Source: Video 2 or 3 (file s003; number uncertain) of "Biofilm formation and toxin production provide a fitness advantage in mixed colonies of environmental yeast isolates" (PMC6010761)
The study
The authors grow environmental isolates of the budding yeast Saccharomyces cerevisiae together in colonies on agar, pairing biofilm-forming strains with smooth strains or with a strain secreting the K2 killer toxin, and compare how each strain fares.

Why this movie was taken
It appears to follow one mixed colony of a biofilm-forming strain (YJM311 or YJM224; which one is not stated) and the K2 toxin strain. The left panel is a light image of the colony, the right panel red fluorescence, presumably the same colony. Red is presumably mCherry in the biofilm strain; the toxin strain could not be labelled. Methylene blue in the agar stains dead cells blue. The medium is probably low pH (toxin active) and low dextrose (biofilm induced), but no label confirms this. Such plates were kept at room temperature for about 6–7 days. Frame interval and scale are not given. The left panel is black in the first frame.

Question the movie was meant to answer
How are the labelled strain and dead cells distributed in the colony over time, and does this change as it grows?

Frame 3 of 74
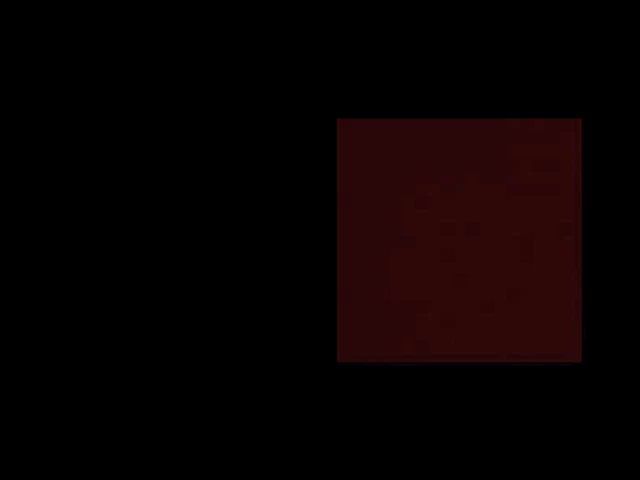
Two yeast strains share one colony on agar and probably compete for the same sugar and surface. The biofilm former, presumably the mCherry carrier, is expected to use cell-surface adhesins, chiefly Flo11 in S. cerevisiae, which low glucose induces; adhesion keeps daughter cells attached to one another and to the agar, and helps the colony spread. Its rival secretes K2, a protein encoded by a double-stranded RNA virus-like element. In other work, K2 binds β-1,6-glucan in the wall of sensitive cells and then makes their plasma membrane leaky, working best in acid; the producer is immune. Living cells reduce methylene blue to a colourless form, whereas dead cells stay stained, so the dye can map killing, though starvation would stain cells too. The movie can test whether biofilm cells hold ground, and where death falls, as the colony expands.

At this point no colony can be made out. The mCherry channel holds only a faint, nearly even glow with no colony edge or sectors, as expected if labelled cells are still few, with agar or cell autofluorescence probably supplying the background; its slight blockiness is compression. The light panel is black, so neither the unlabelled toxin strain nor dead cells can be assessed yet.

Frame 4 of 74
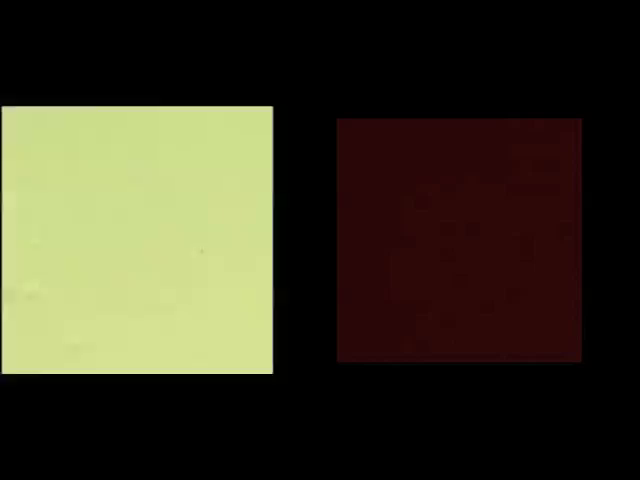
The two strains have not yet built a visible colony. The light view, which has only now come on, shows nearly uniform agar, so the founding cells are probably still too few, or too thinly spread, to form an opaque mass at this magnification. One tiny dark speck and a few fainter marks could be small clumps of cells, but they could equally be flaws in the agar. Nothing yet shows which, if any, will grow.

No dye-stained patch stands out, so this view gives no evidence of mass killing. That does not show the toxin is inactive: a few producers would release little K2, which would be diluted as it diffuses into the agar, and scattered dead cells could go unseen. The mCherry glow is unchanged, with no local peak matching the speck, so it still reads as background. This near-empty field is a useful baseline for later growth and staining.

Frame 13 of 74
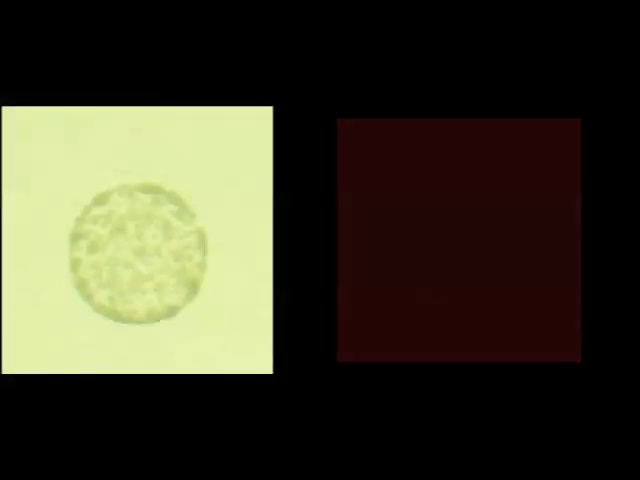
The founding cells have multiplied in place, turning a barely visible circular footprint into a mottled disc. The outline appears faintly first, then darkens at almost the same diameter, so the cells are filling in already occupied ground rather than spreading outward. That pattern suggests a spotted drop holding many founders, whose separate microcolonies are now thickening and merging; the pale gaps are probably still thinly populated. The denser rim may reflect cells carried to the drop's edge as it dried, helped by richer access to sugar from surrounding agar. The early speck lies at this rim, but its identity remains uncertain.

The mCherry channel still shows no disc; its overall dimming includes the surroundings, so it does not indicate loss of labelled cells. One barely detectable brighter spot stands out from the otherwise flat field and could be a first labelled clump, but it is too weak to trust alone. Labelled cells elsewhere may be too sparse or dim to detect. The dark patches show no distinct methylene-blue staining and could simply be denser cells scattering light, so neither strain's position nor toxin killing can be read yet.

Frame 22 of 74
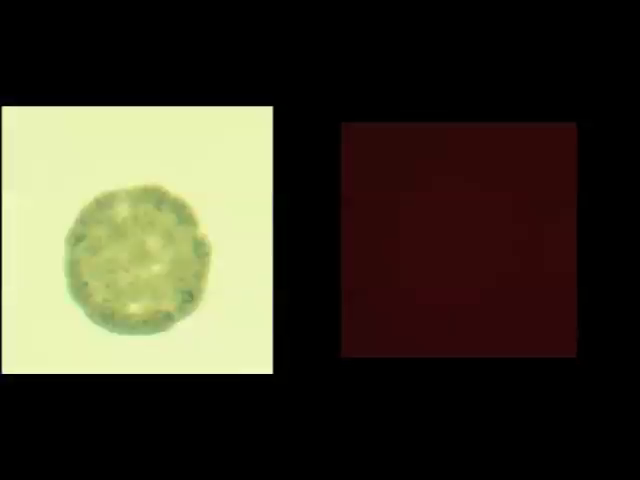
The separate microcolonies have now merged into one nearly continuous colony: the pale gaps have mostly closed and the interior has turned much more opaque, as expected when dividing cells pile up and push into the thin ground between neighbours. The margin has also begun to move outward, by roughly 7–8% in diameter, with a more lobed edge; the notch has partly filled. The light view changes in jumps between held images, so growth rate cannot be read from it.

The first candidate methylene-blue staining appears as small blue-green foci, mostly near the rim. One persists at the same site and darkens, which favours real local staining over altered lighting alone. The foci may mark sensitive cells killed by K2 where the strains meet, but clumps of dense cells or other causes of death remain possible.

The mCherry channel briefly shows very faint spots along one flank, one of them where the earlier lone spot lay. That repeat makes a small labelled clump there more likely. The panel then brightens overall and the spots give way to a vague central excess with no colony outline, so the labelled strain's full extent still cannot be placed.

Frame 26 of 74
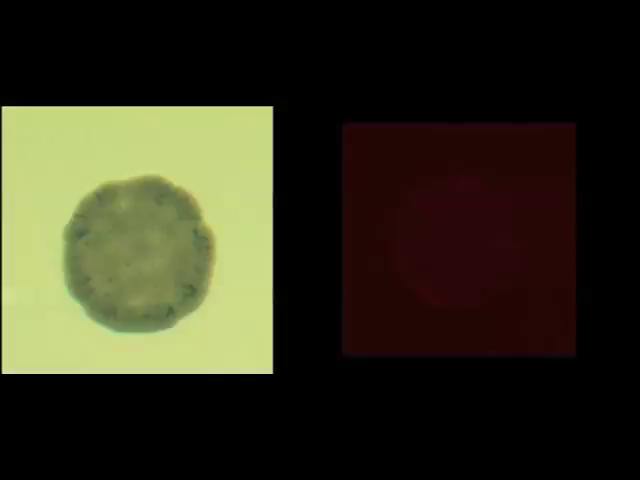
The colony is thickening and still spreading. It now blocks light much more strongly, beyond the general dimming of the agar, and its pale interior gaps have largely filled, as expected when dividing cells stack into more layers. The margin has advanced about 4–5% in diameter and bulges into lobes, probably where edge cells with the best access to sugar divide faster or outnumber their neighbours.

The candidate methylene-blue foci have become sharper and more numerous. Several keep their sites in a broken ring just inside the margin, so newer growth appears to have passed them, leaving dead or poorly reducing cells behind. K2 killing where strains meet could explain this patchiness; local starvation or dense clumps could too.

The mCherry channel shows a faint disc matching the colony for the first time, supporting that both views show the same one. A short, brighter arc near its edge hints at a labelled patch, but the outline appears abruptly, so compression may shape it. The interior is too weak to place either strain.

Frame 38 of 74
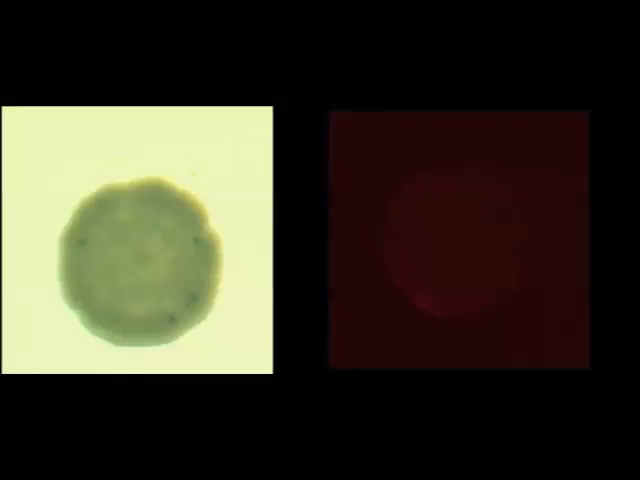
The colony keeps expanding at its margin, adding about 7% in diameter, while its older interior stays put. Four of the candidate methylene-blue foci hold nearly the same positions relative to the colony centre as the edge moves away from them, as expected if they are trapped, non-dividing cells overtaken by new growth. The new outer band has no obvious foci, so K2 killing, if it caused them, may have been concentrated at early contacts between strains. The other foci fade when the view turns brighter and softer, so that loss does not show cells recovering; thicker growth may also hide them.

The mCherry disc is now clearer, with a stronger arc along one stretch of the rim that first brightens and spreads, then softens. This supports a labelled patch at the growing edge, where biofilm cells probably have more sugar and oxygen. Much of the disc's apparent enlargement comes from the panel zooming. The arc does not obviously coincide with the foci, but weak signal leaves the strain boundary unresolved.

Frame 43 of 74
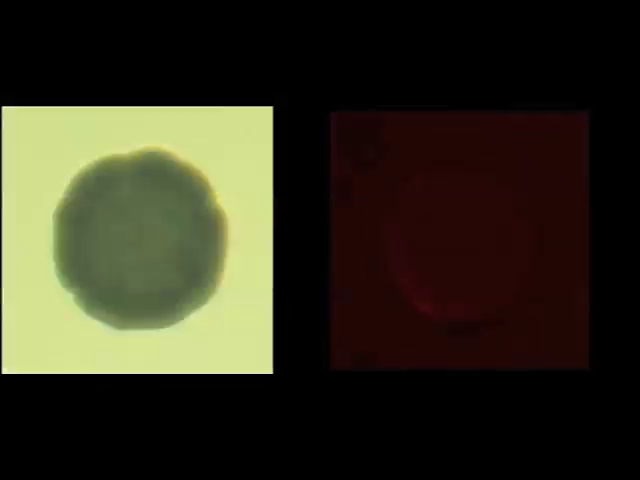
The colony keeps spreading at about the same modest scale, adding roughly 7% to its diameter, so its edge cells still have enough sugar to divide. The growth appears in two jumps because images are held. The rim lobes and the indentations between them keep their places, as expected when non-motile yeast expand by local division and neighbouring lineages stay side by side. The interior darkens much more than the agar, which fits added cell layers, although exposure changed too. The slightly denser belt around a paler centre, present since the microcolonies merged, is becoming less distinct as the centre thickens or stains to match it.

The candidate dead-cell foci fade almost completely. Much of this comes with a softer, darker view, so overgrowth or lost contrast is likelier than recovery.

The mCherry disc weakens in its interior while the rim arc persists and lengthens along one flank. This strengthens the case for labelled cells concentrated at part of the growing edge, away from most of the foci if both panels share an orientation. Uneven illumination remains possible.

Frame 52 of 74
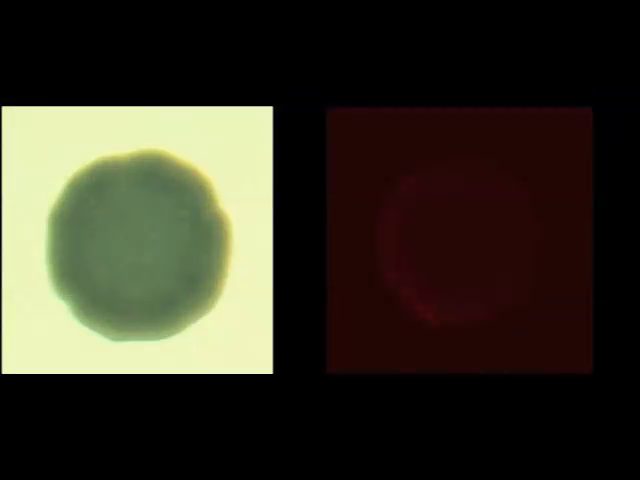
The colony is still advancing slowly, adding about 5-6% to its diameter, so cells at the margin evidently still reach enough sugar to divide while the interior depends on what diffuses past them. The main lobe and its neighbouring indentation persist, but the small notch on the opposite flank becomes shallower, probably as daughters from both sides push into it.

The interior looks paler only because the whole view is brighter. Compared with agar of the same brightness soon after frame 38, it is now darker and its tint has moved clearly toward the dye, nearly uniformly across the colony. That fits thicker cell layers holding more unreduced methylene blue, through dead cells, low metabolism or both; it is a diffuse change, not a moving front of death. The candidate dead-cell foci do not return even in brighter light, which fits burial under new growth, though the softer image could still hide them.

The whole mCherry disc briefly stands out from the agar, brightest at the same spot on the flank, before the interior excess halves and a crescent remains. The persistent flank supports a labelled lineage holding its stretch of the edge; the faint, even interior could be sparse labelled cells or autofluorescence.

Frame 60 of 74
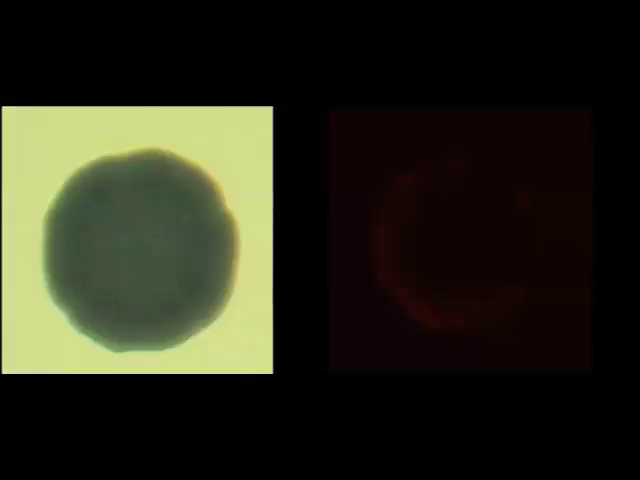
The colony keeps widening by about 6%, so its edge cells are still dividing despite an interior that probably has little sugar left. The edge gains more ground on the side with the flattened margin than on the opposite one, but the colony may have drifted in view, so I would not call this faster growth by either strain. The lobes and the flank indentation persist, consistent with sedentary lineages growing side by side.

The labelled cells still appear concentrated in one stretch of rim. The faint interior mCherry excess disappears first, while the agar glow is unchanged, and only afterwards does the background drop across the whole panel. The crescent stays traceable through both steps and broadens around its brightest spot. The flank signal is therefore the robust one. The lost interior glow had been above the agar, so it came from the colony; sparse labelled cells being buried or dying, autofluorescence, or absorption by added dye could explain its loss.

The interior darkens late, together with the agar, so exposure contributes. No clear methylene-blue foci return, leaving no evidence of new killing where the strains might meet.

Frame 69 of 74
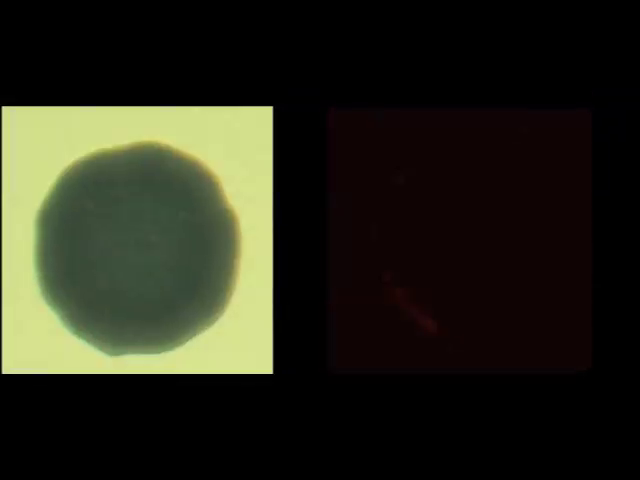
The colony is still growing outward, adding about 5% to its diameter, so its margin cells have not yet run out of usable sugar. Its lobes and flank indentation persist, as expected if neighbouring lineages keep their stretches of edge. The interior ends slightly darker although the agar is about as bright as before, which makes thicker cell layers or more retained methylene blue likelier than exposure alone. No discrete dead-cell foci reappear.

The mCherry signal first forms an almost complete ring, strongest along the familiar flank, then shrinks to a short streak there. The whole panel brightens and dims with it, so this is not evidence that labelled cells died. The streak probably marks the densest labelled patch; the fainter ring could be sparse labelled cells or autofluorescence.

Dye masking or poor mCherry maturation is unlikely to hide many labelled cells in the dark interior. A companion colony with a similar dye tint, though somewhat less opaque at this stage, glows with mCherry right across its centre. The labelled companion colonies also become folded or cobbled, whereas this one stays smooth and low-featured. Both observations suggest that biofilm cells are a minority here and the unlabelled toxin strain builds most of the colony; a few buried labelled cells could still be missed.

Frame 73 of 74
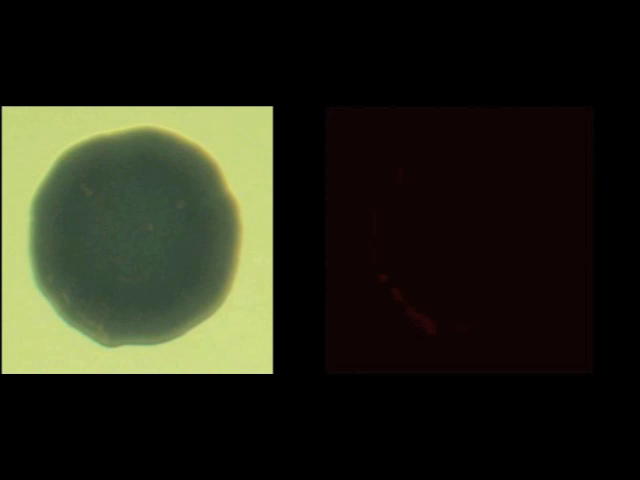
The colony is still expanding, gaining about 2% in diameter, so some margin cells keep dividing to the end of the movie. It also shifts within the light view, so the uneven edge advance does not mean that one strain is winning.

The labelled patch resolves into a chain of clumps along the same flank, with faint traces farther round the rim. The whole picture sharpens at once, so this is probably better visibility rather than a band breaking up. It fits small clusters of biofilm cells persisting at the edge of a mostly unlabelled colony.

Small pale-brown flecks become clear in the darker colony, some already faintly visible. They look less stained than their surroundings, so I would not count them as dead-cell foci. Those on the labelled flank occupy the same sector as the mCherry chain when each is placed relative to its own colony's centre, both just inside the margin, so they are probably the same clumps of living biofilm cells. The few flecks deeper inside have no mCherry counterpart and stay unidentified. No sharp methylene-blue boundary links K2 killing to this patch.

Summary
Two yeast strains probably share this colony: a biofilm former, presumably carrying mCherry, whose adhesive daughters should stay clumped, and a K2 secretor that can kill sensitive neighbours. Living cells decolourise methylene blue, so stain can report death or lost metabolic activity. With no frame interval, I can time events only by frame.

No colony is visible at frames 3–4. By frame 13 scattered microcolonies fill a disc, probably the spotted drop, and by frame 22 they have merged. Division then pushes the margin outward to the end, widening the colony by about 45% between frames 22 and 73. Each fresh image adds a similar width, so if images were evenly spaced the edge advanced at a nearly steady speed, as expected when only a rim of cells drives spread. Lobes and an indentation persist, and the surface stays smooth. Small dye-stained foci appear near the rim around frame 22, are overtaken by new growth by frame 38, and then fade from view. From about frame 38 to 52 the whole interior takes on the dye's tint as it thickens. The mCherry signal is hinted at by faint spots on one flank at frames 13–18, becomes an arc there by frames 26–38, is a crescent at frame 60, and resolves into clumps by frame 73. A weak interior glow is lost between frames 52 and 55.

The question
The movie answers it partly. Detectable labelled cells are concentrated along one flank of the rim and stay there as the colony grows (frames 38, 60 and 73). The bright stretch spans only about a sixth of the margin at the end, with faint traces beyond. They neither take over nor disappear. The paper's other two colonies carry mCherry throughout and become folded or cobbled, one of them with a dye tint similar to this colony's. So the dark, smooth interior here is probably mostly toxin strain, not hidden biofilm, although which strains those colonies contain is not labelled. Candidate dead cells form discrete foci near the early margin (22, 38), mostly away from the labelled arc. Later, diffuse dye tint replaces visible foci (52–73), but stained dead cells cannot be separated from thick, poorly metabolising layers. Weak fluorescence and the unlabelled toxin strain prevent measuring strain proportions or placing their boundary, and the start does not show how many labelled cells were spotted. The pattern fits K2 suppressing the biofilm strain, but no visible dye boundary proves it.

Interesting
1. Four stained foci keep their distance from the colony centre while the margin passes them (frames 26–38). They may be non-dividing clumps killed at early strain contacts. I am confident that they stay put, but unsure of the cause. Comparing K2-cured, K2-resistant and single-strain colonies, with a second viability dye, would test this.

2. Pale-brown flecks on the labelled flank at frame 73 occupy the same sector of the rim as the mCherry clumps. They are probably adhesive biofilm clusters that reduce or exclude methylene blue, and so survive beside stained cells. Confidence is moderate for the flank flecks and low for those deeper inside, which have no mCherry match. Picking flecks for mCherry imaging and viable counts, and repeating with a *flo11* deletion, would test it.

3. The labelled patch and the margin's lobes both persist, and faint spots at frames 13–18 already lie on the later labelled flank, suggesting that early placement fixes which lineages occupy the edge. I am fairly confident of persistence, but not that strain identity shapes the lobes. Replicate colonies with varied founder ratios, and colonies of two differently labelled but otherwise identical strains, would separate chance from toxin or adhesion effects.

